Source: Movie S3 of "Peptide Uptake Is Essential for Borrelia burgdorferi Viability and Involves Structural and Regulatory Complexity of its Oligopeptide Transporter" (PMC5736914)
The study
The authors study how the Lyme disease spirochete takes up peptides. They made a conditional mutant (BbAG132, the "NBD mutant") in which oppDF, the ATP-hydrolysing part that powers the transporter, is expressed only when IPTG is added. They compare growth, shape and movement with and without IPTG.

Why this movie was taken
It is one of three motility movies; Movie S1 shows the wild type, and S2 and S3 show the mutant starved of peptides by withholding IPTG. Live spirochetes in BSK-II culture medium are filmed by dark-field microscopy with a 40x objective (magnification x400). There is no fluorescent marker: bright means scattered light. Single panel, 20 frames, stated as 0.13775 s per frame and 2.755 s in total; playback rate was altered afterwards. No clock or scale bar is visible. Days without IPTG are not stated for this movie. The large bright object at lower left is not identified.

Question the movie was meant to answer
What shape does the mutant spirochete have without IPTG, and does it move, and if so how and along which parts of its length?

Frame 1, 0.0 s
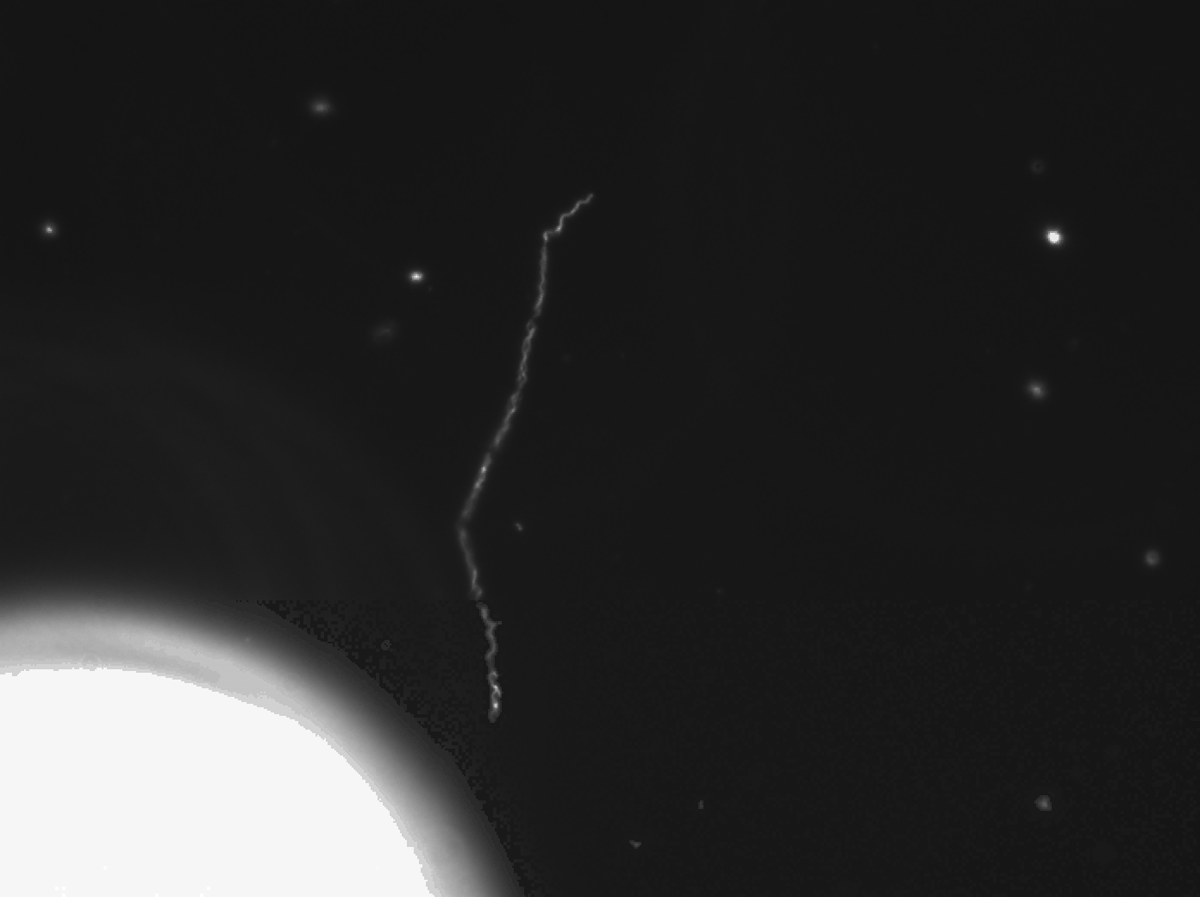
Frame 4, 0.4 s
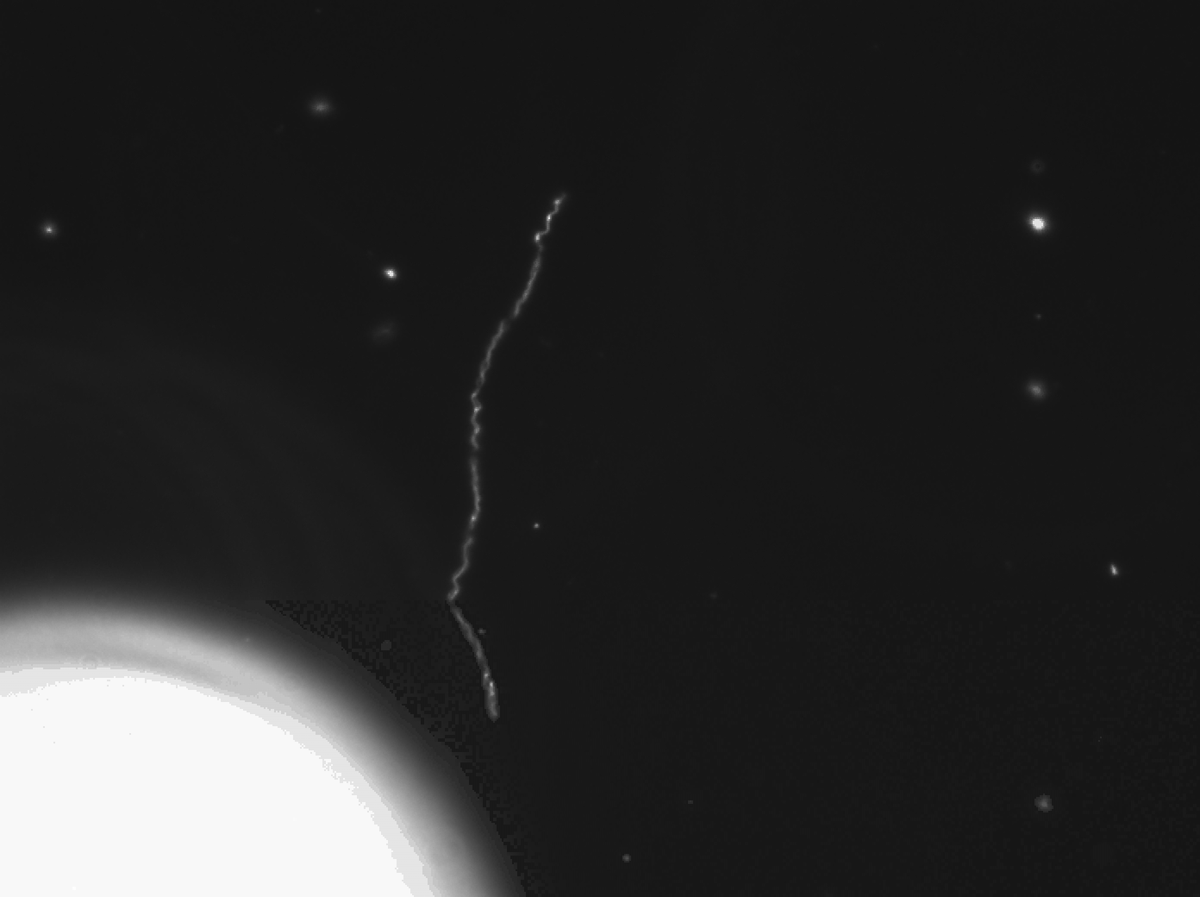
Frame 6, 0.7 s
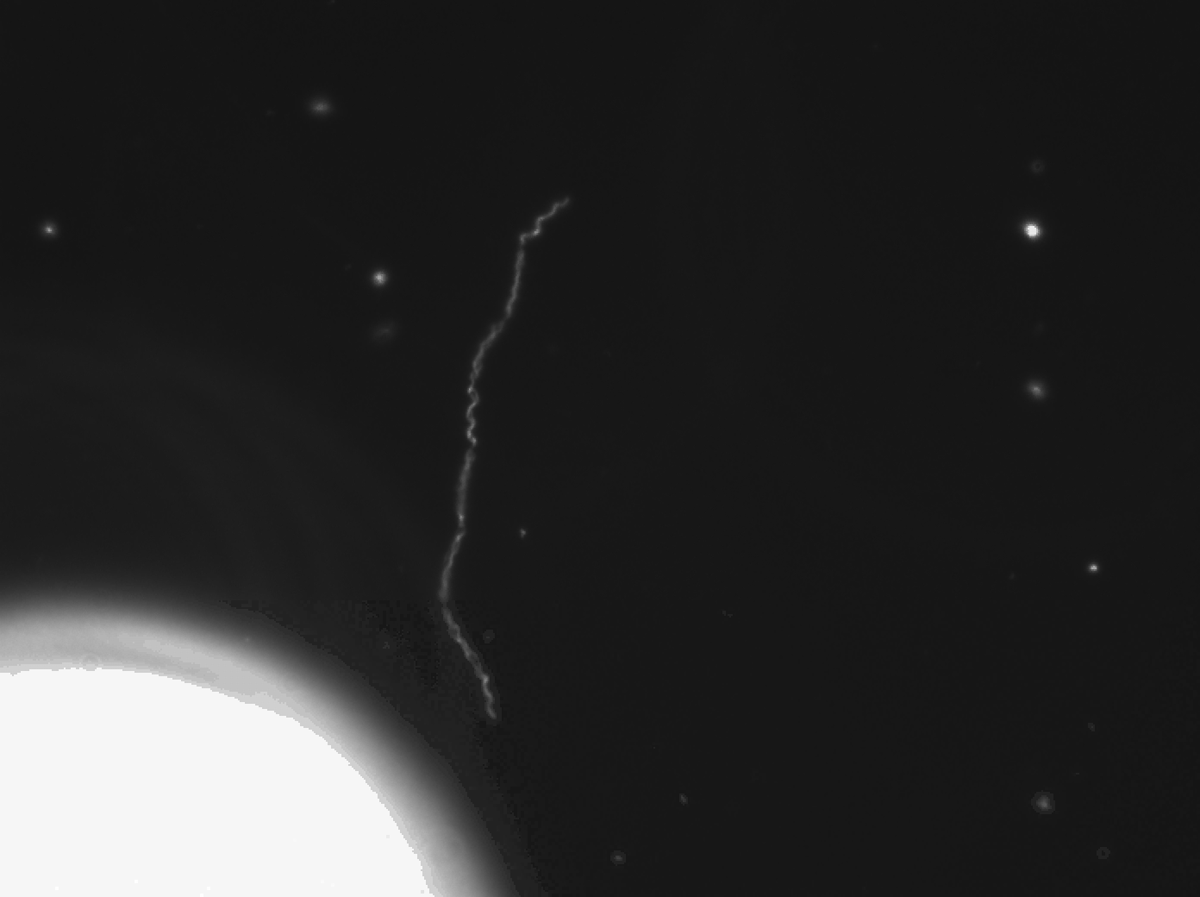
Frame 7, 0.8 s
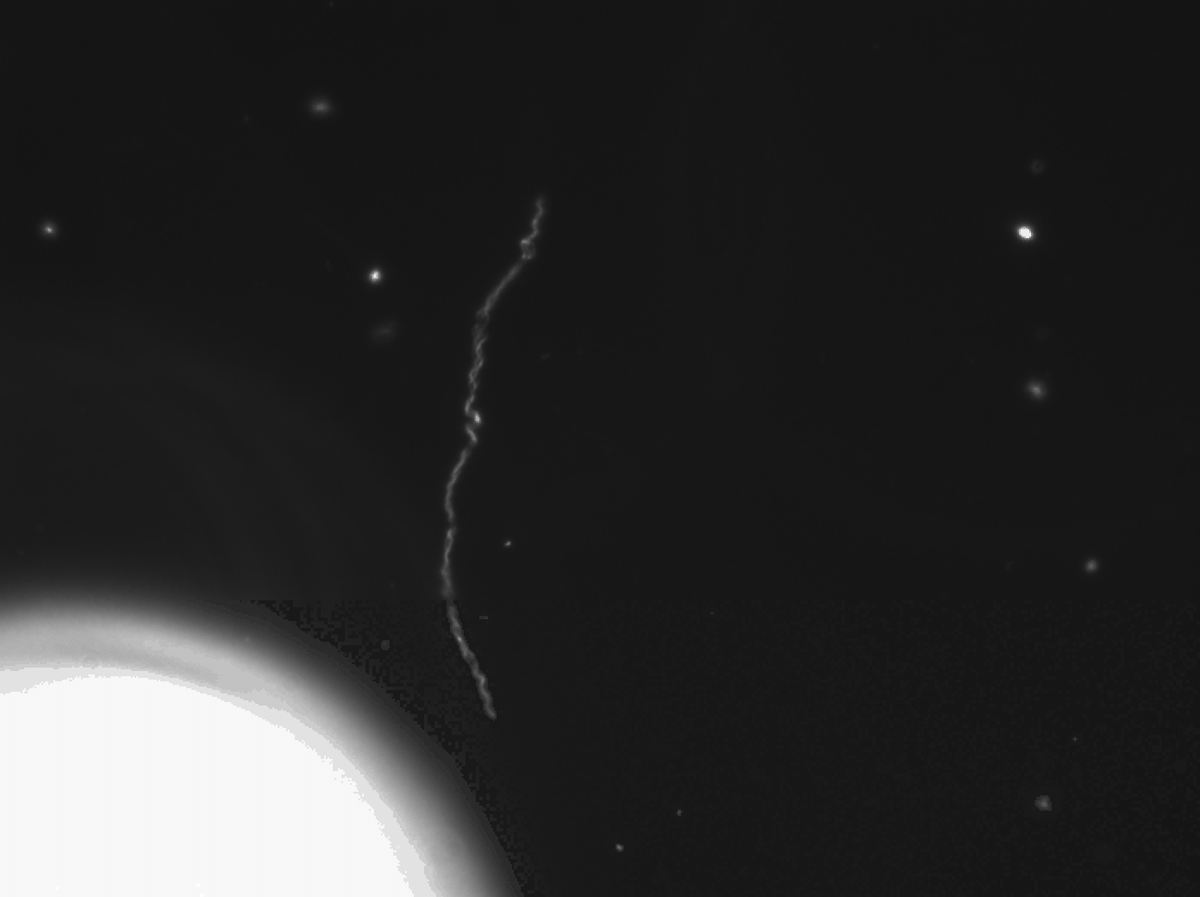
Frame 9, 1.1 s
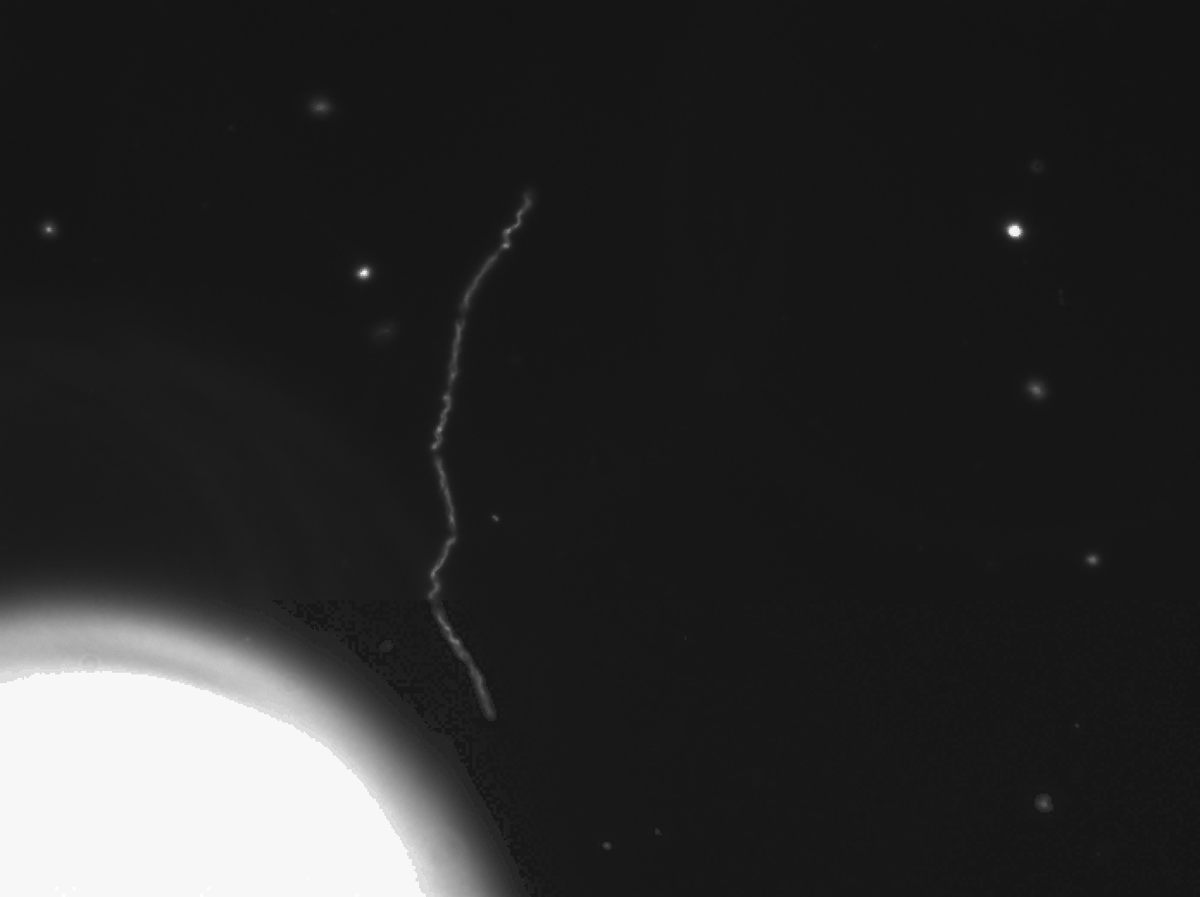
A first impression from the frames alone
The end segment folds and realigns with a rough rhythm, mostly to one side. Seen: it is sharply angled at 0.0, 0.7, 1.2-1.4, 1.7-1.8 and 2.3 s and nearly in line at 0.3, 0.8, 1.5, 1.9, 2.2 and 2.5 s, so folds recur about every 0.5-0.7 s. The clear folds go to the same side until 2.6 s, when it crosses over. The tip moves farther than nearby particles. Inference: either a flexible joint is flexed by flagellar torque, or a bent end gyrates about the body axis. One-sided folding favours a joint, while the late crossing keeps gyration open. The apparent rhythm may be an alias of faster beating.

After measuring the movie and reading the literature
Starved Lyme spirochete swings its end both ways
In one over-long, peptide-starved Lyme spirochete the end piece bends by up to about 40 degrees, more strongly to one side but also to the other, while the next piece tilts the opposite way; the film is too slow to show a rhythm or to tell a hinge from a rotating bent end.

A Borrelia starved of peptides keeps growing without dividing. In Movie S3 one such cell, about 555 px along its length against roughly 100 px for the wild type in S1, carries a short wavy end segment. The first reader saw that segment fold and straighten, mostly to one side, with a rough rhythm.

First, what is untested or went against us. There is no motor-off control and no depth or high-speed record, so the cause of the swing is inferred. A gyrating end should look shorter when aligned; it did not. An automatic search for doubled outlines found none in 19 frames, though three look smeared by eye. In S2 the wavy end stays on one side of the body line in 19 of 20 frames, which favours one-sided bending in that cell.

The folding itself is real. Three measurements, one excluding the joint altogether, agree that the angle between the end and its neighbour ranges from about +40 to -40 degrees. The cell and free particles drift left together, but the tip also moves about 10 px per frame relative to the body. Only frame 5, which is black, is faulty.

'Mostly one side' is half right. Large folds favour one side, 8 against 2-4 of 19 frames, but the sign is opposite in 8-9 of 19, and clear crossings occur at frames 7, 15 and 17, well before the last. The rhythm is no stronger than in shuffled data (p = 0.49); the same test finds artificial rhythms when regular or mildly jittered, but only about half the time when very irregular.

One feature was not in the first reading: when the end swings one way, the next segment tilts the other, in 15 of 17 consecutive steps (r = -0.78, p = 0.0002). This is seen in one cell. It may be counter-rotation or only the sideways movement of a flexing joint. Motor-driven swinging about a soft junction explains the data best; whether the end gyrates or flexes in a plane stays open.

The paper already says such cells oscillate in segments, citing this movie, and that others move only at their poles; Fig 5D shows a bent wavy end without comment. Pole-limited motion and division-site kinks are known in flagellin-depleted Borrelia, and gyrating ends with a counter-rotating cylinder are standard for Leptospira. What remains new is a modest detail of a reported behaviour in a single cell.

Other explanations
1. Joint flexed mainly in the image plane (about 35%). For: large folds 8 v. 2-4 to one side; S2 end on one side in 19 of 20 frames; bend is most variable near the joint (sd 17-18 deg at 40-55 px; 5-15 deg elsewhere); no end shortening. Against: bend has the other sign in 8-9 of 19 S3 frames, so no one-way stop there; source paper reports no septa.
2. Gyration of a bent end about the body axis (about 40%). For: both signs, opposite tilt, smeared outlines by eye. Against: failed shortening test; one-sided S2; no full circle seen.
3. Passive Brownian, flow or focus effect (about 10%). For: leftward drift, some defocus, no motor-off control. Against: reversals of tens of degrees between frames, larger than common drift; active waves.
4. Independent behaviour of this single cell, such as motor reversals at random (about 15%). For: no rhythm (p = 0.49), no sign order (12 runs v. 10.5, p = 0.32). Against: nothing measured; cannot be tested here.
A true 0.5-0.7 s beat is about 5% and could accompany any of these. Splice or repeat artefact is excluded as cause: only frame 5 is faulty and all consecutive frames differ.

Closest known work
Nearest: PMC5736914 (opened, source): same cell; 'oscillated in segments' and pole-only motility. Left as new: only the sign, size and neighbour tilt of the end bend in this one cell.
PMC7851697 (opened): flagellin-depleted B. burgdorferi with twitching or pole-localised motion and an occasional kink at the division site; FtsI-depleted filaments up to almost 100 um can bend tightly. Same: pole-limited motion, kinks. Differs: other depletion, no end angle over time in passages read.
PMC7225975 (opened): review; cylinder believed to rotate opposite to periplasmic flagella; Leptospira gyrates bent ends; Borrelia described by wave propagation. Same mechanics, other species.
PMC8837006 (opened): Leptospira end gyration ~50 Hz, cylinder ~100 Hz; other species.
PMC13712777 (opened): flhG deletion gives elongated rod-shaped cells with motility defects; no end-fold dynamics in passages read.
PMC8609358, PMC11607428, PMC2237901 (opened): no matching description in passages searched.

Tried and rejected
Sinusoid search 0.5-3.6 Hz: nothing above chance, with positive control. Sign-run test: p = 0.32. Cone test by length, tip brightness and sharpness: no support for gyration. Automatic doubled-outline count: 0 of 19, no positive control, so by-eye doubling (3 of 19) is not measured. Whole-body trace failed in 17 frames, redone. S2 two-line fit (12 of 20 positive, -62 to +88 deg) fits poorly and is dropped; an offset measure puts the S2 end on one side in 19 of 20 frames, r = -0.92 with body slope, inflated because both use the same line. My earlier statement that frame 8 bends clearly the other way is withdrawn (+1 deg). Eleven searches were not needed: the ten allowed or fewer found no paper measuring this fold. No micrometre calibration used.

